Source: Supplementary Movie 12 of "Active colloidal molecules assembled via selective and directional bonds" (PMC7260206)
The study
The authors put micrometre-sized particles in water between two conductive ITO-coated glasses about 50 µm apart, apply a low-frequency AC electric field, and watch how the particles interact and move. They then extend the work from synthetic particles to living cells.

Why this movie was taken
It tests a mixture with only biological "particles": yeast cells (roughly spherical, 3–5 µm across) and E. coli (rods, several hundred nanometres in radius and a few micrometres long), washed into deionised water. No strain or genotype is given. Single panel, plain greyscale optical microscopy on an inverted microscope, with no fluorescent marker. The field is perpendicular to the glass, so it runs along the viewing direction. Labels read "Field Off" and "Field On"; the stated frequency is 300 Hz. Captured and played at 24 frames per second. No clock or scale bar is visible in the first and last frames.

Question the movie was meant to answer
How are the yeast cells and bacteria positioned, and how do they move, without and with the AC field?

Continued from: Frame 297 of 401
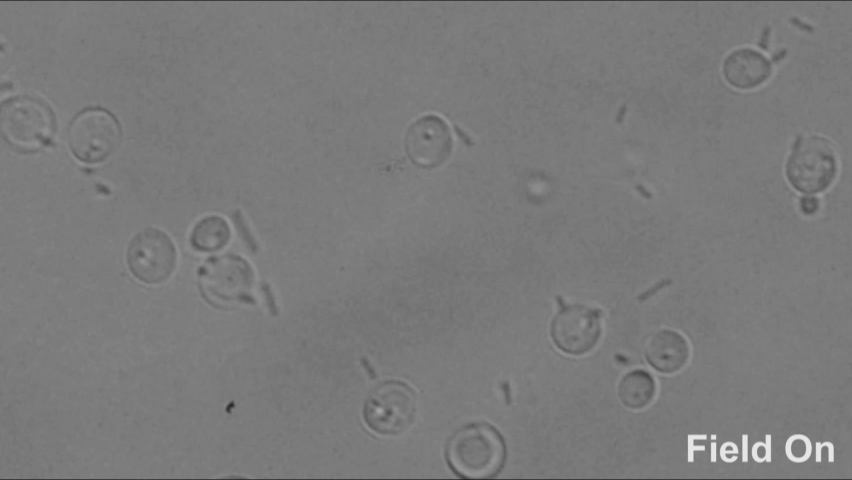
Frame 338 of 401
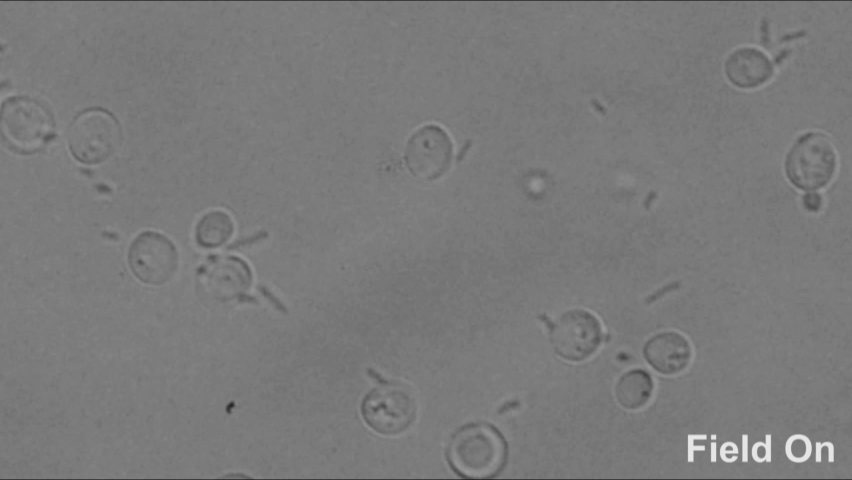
The central cluster has nearly stalled because, it seems, its two remaining E. coli now sit almost opposite each other. One rod slides from the yeast's top to its upper left and the other from the upper right down to its right edge. The yeast creeps only about an eighth of a diameter downward in 1.7 s, so rods on both sides probably make its electrohydrodynamic flows cancel.

The lower central yeast gives no sign of sustained propulsion: its rod first lies flat along the top, then ends touching the upper left edge end-on, yet the yeast stays put. Its earlier step was therefore not clearly driven by capture.

Attraction is also weak or short-ranged. The rod lost from the central cluster turns sideways and hovers just short of the lowest yeast without docking. A rod appears beside the trio's left yeast and moves outward, probably from above or beneath it. The yeast above centre drifts down about a fifth of a diameter with its rod alongside, rather than directly behind.

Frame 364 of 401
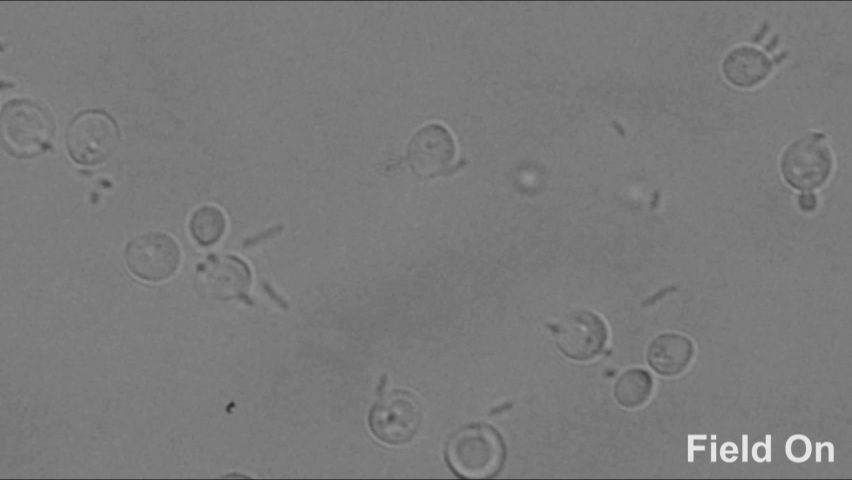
Capture can be abrupt while the clusters themselves hardly progress. The E. coli that emerged beside the trio's left yeast darts upward by over half a yeast diameter, mostly within about 0.2 s, then stops beside another rod beneath a neighbouring yeast. That outpaces ordinary diffusion, so strong local inflow or a brief swim is plausible.

The lower central yeast, with its rod end-on at the upper edge, moves down and right by about a fifth of a diameter in 1.1 s, and the rod follows as it swings upright. The direction fits a weak push from unbalanced electrohydrodynamic flow, but the distance is no more than this yeast covered in a second before the field, so thermal motion is enough to explain it.

The central cluster remains nearly stalled, as expected with one rod at the upper left and the other sliding from the right edge to the lower right.

Elsewhere binding stays loose: the trio's upper yeast and the long rod draw apart. At upper right, three rods line up nearly parallel, yet their yeast, probably held by the glass, still hardly moves.

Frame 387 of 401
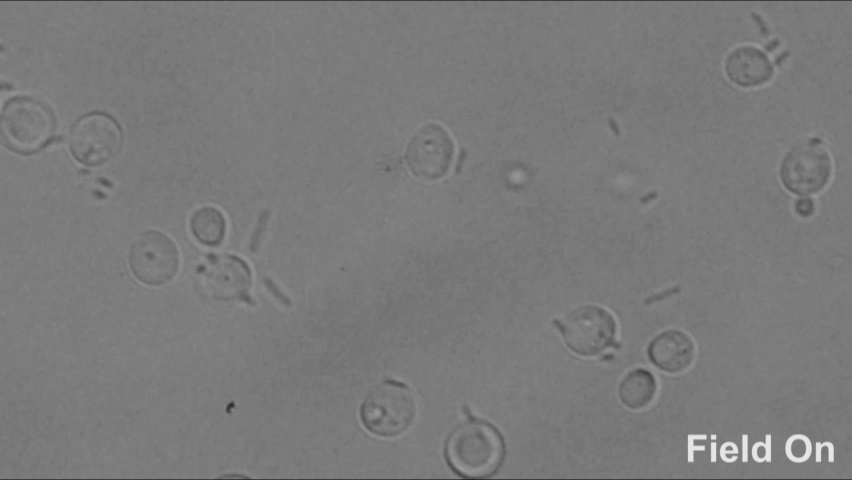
Capture by flow probably continues, and it can be abrupt. The E. coli that hovered beside the lowest yeast barely moves for about 0.6 s, then reaches the yeast's top edge within roughly 0.2 s, lies along it and turns end-on. Perhaps it wandered into a stronger part of the inward electrohydrodynamic flow, though a brief swim could do the same.

Cells also exchange partners. A rod beside the smaller lower-right yeast leaves it, turns through the gap and joins the rod at the central yeast's lower right, as expected where two inflows compete. The central yeast, nearly stalled before, moves right and slightly up by about 0.2 of a diameter. With rods on opposite sides, the push is hard to assign.

The lower central yeast reverses: it shifts about 0.2 of a diameter up and left, toward its rod, which swings flat along the top edge. Such back-and-forth steps, no larger than its jitter without the field, look more like thermal motion than propulsion by the rod. At upper right, the outer rod turns but the yeast stays put.

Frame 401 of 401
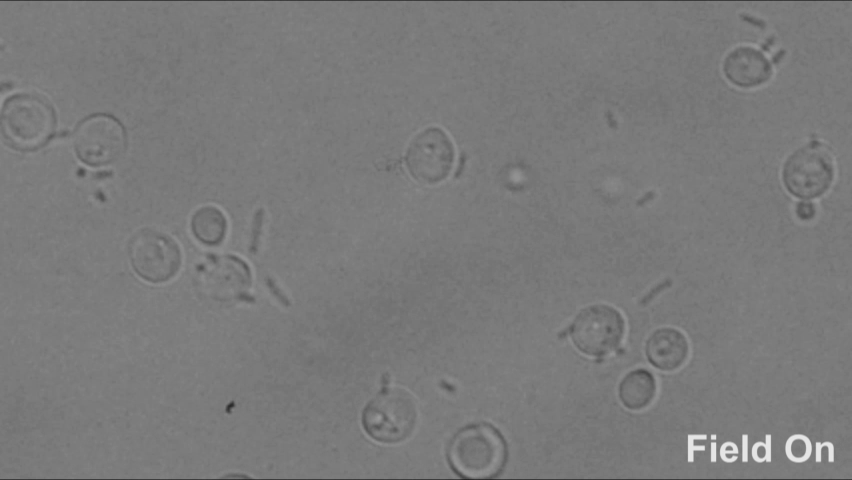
The system ends as it ran throughout the field, with loose clusters that form, rearrange and break up. The E. coli that had reached the lowest yeast leaves it within about 0.2 s and retreats up and left by over half a yeast diameter in total. Inward electrohydrodynamic flow therefore holds E. coli only weakly here; thermal motion, a competing inflow or a brief swim could free it.

On the lower central yeast, the rod swings from flat to end-on at the top edge, and the yeast shifts only about a tenth of its diameter downward, within thermal range, so no effect of rod angle can be claimed.

The central yeast keeps moving right, by about 0.16 of a diameter. One rod pivots to its lower left while the two below spread apart, so rod asymmetry may push it. The larger lower-right yeast also shifts toward it and their gap narrows, so yeast–yeast attraction may contribute. At upper right, the outer rod turns but the yeast stays put.

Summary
Deionised water leaves yeast and E. coli with thick, polarisable ion clouds. An AC field should polarise both and drive electrohydrodynamic flow along the electrode, drawing unlike cells together; the flow itself was not imaged. After a title card, only about 1.2 s is shown with the field off (to about 4.2 s on the movie clock); the cells jostle and drift slightly. About 0.1 s before the label switches, many mobile cells change focus together while a stuck yeast and dirt do not, so the field itself probably shifts or tilts them. Free rods lie flatter, rods move toward yeast, and by about 5.5 s mixed clusters form. Two yeasts at lower right close from about three diameters to near contact by about 5.3 s. The yeast near the left edge runs about one diameter toward the leftmost yeast within 2 s, then stops short of it.

The central yeast, with three rods on its left, moved rightward at roughly 2 µm/s (about 5–8 s). It slowed as the rods spread, turned downward (9–12 s), lost a rod near 11.5 s, nearly stalled with rods on opposite sides (12.4–15 s), then crept right. This fits propulsion by unbalanced flow, as known for asymmetric colloidal dimers on an electrode (PMC10558450). Binding stayed loose to the end (16.7 s): rods slid, swapped partners and left, and the initial trio of yeasts opened.

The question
Partly answered. Without the field, both species are scattered, apart from a few existing contacts, and show only jitter and slow drift (frames 73–98). With it, E. coli gather at yeast edges, often end-on, and some yeasts approach each other (frames 104–145). Lopsided clusters can move with the yeast leading. The central one is the clear case (frames 131–199): it covers about 0.5 diameters per second, four times its drift before the field, and its slowing and turning follow rod rearrangement (frames 213–338). It also nears the lower-right yeasts, but it slows as it approaches, so attraction to them does not easily explain the motion. The fast run of the yeast near the left edge could be propulsion or yeast–yeast attraction. One cluster therefore carries most of the evidence. A yeast above centre without visible rods also moved about 0.7 diameters right in under 3 s, unexplained, and the lower central yeast moved no more with a docked rod than without one. The field is never switched off again, so reversibility is untested, as are frequency dependence and any role of swimming.

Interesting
E. coli often dock by one pole (frames 145, 199, 297). Converging flow could align them, or polar surface chemistry could favour attachment. I am confident of the pose, unsure of the cause. Label old and new poles, compare flagella-less mutants and similar-sized inert rods, and track flow with tracers.

Yeast seem to act on yeast at a distance: the run near the left edge ends with a lasting gap of about a third of a diameter, while the lower-right pair comes nearly into contact. Inflow balanced by dipole repulsion could set such spacings, and cell height may change the balance. The approach and the gap are clear, their cause is not. Repeat with yeast alone, vary frequency, and track height. The immobile upper-right yeast, by contrast, was equally still before the field and is probably stuck to the glass.

Granules in the central yeast rearrange as it travels. The cell may roll beneath loosely held rods, or its vacuole contents may move. I am moderately sure of the change and cannot choose between these. Label bud scars and vacuole together, then repeat with killed yeast and with the field off.

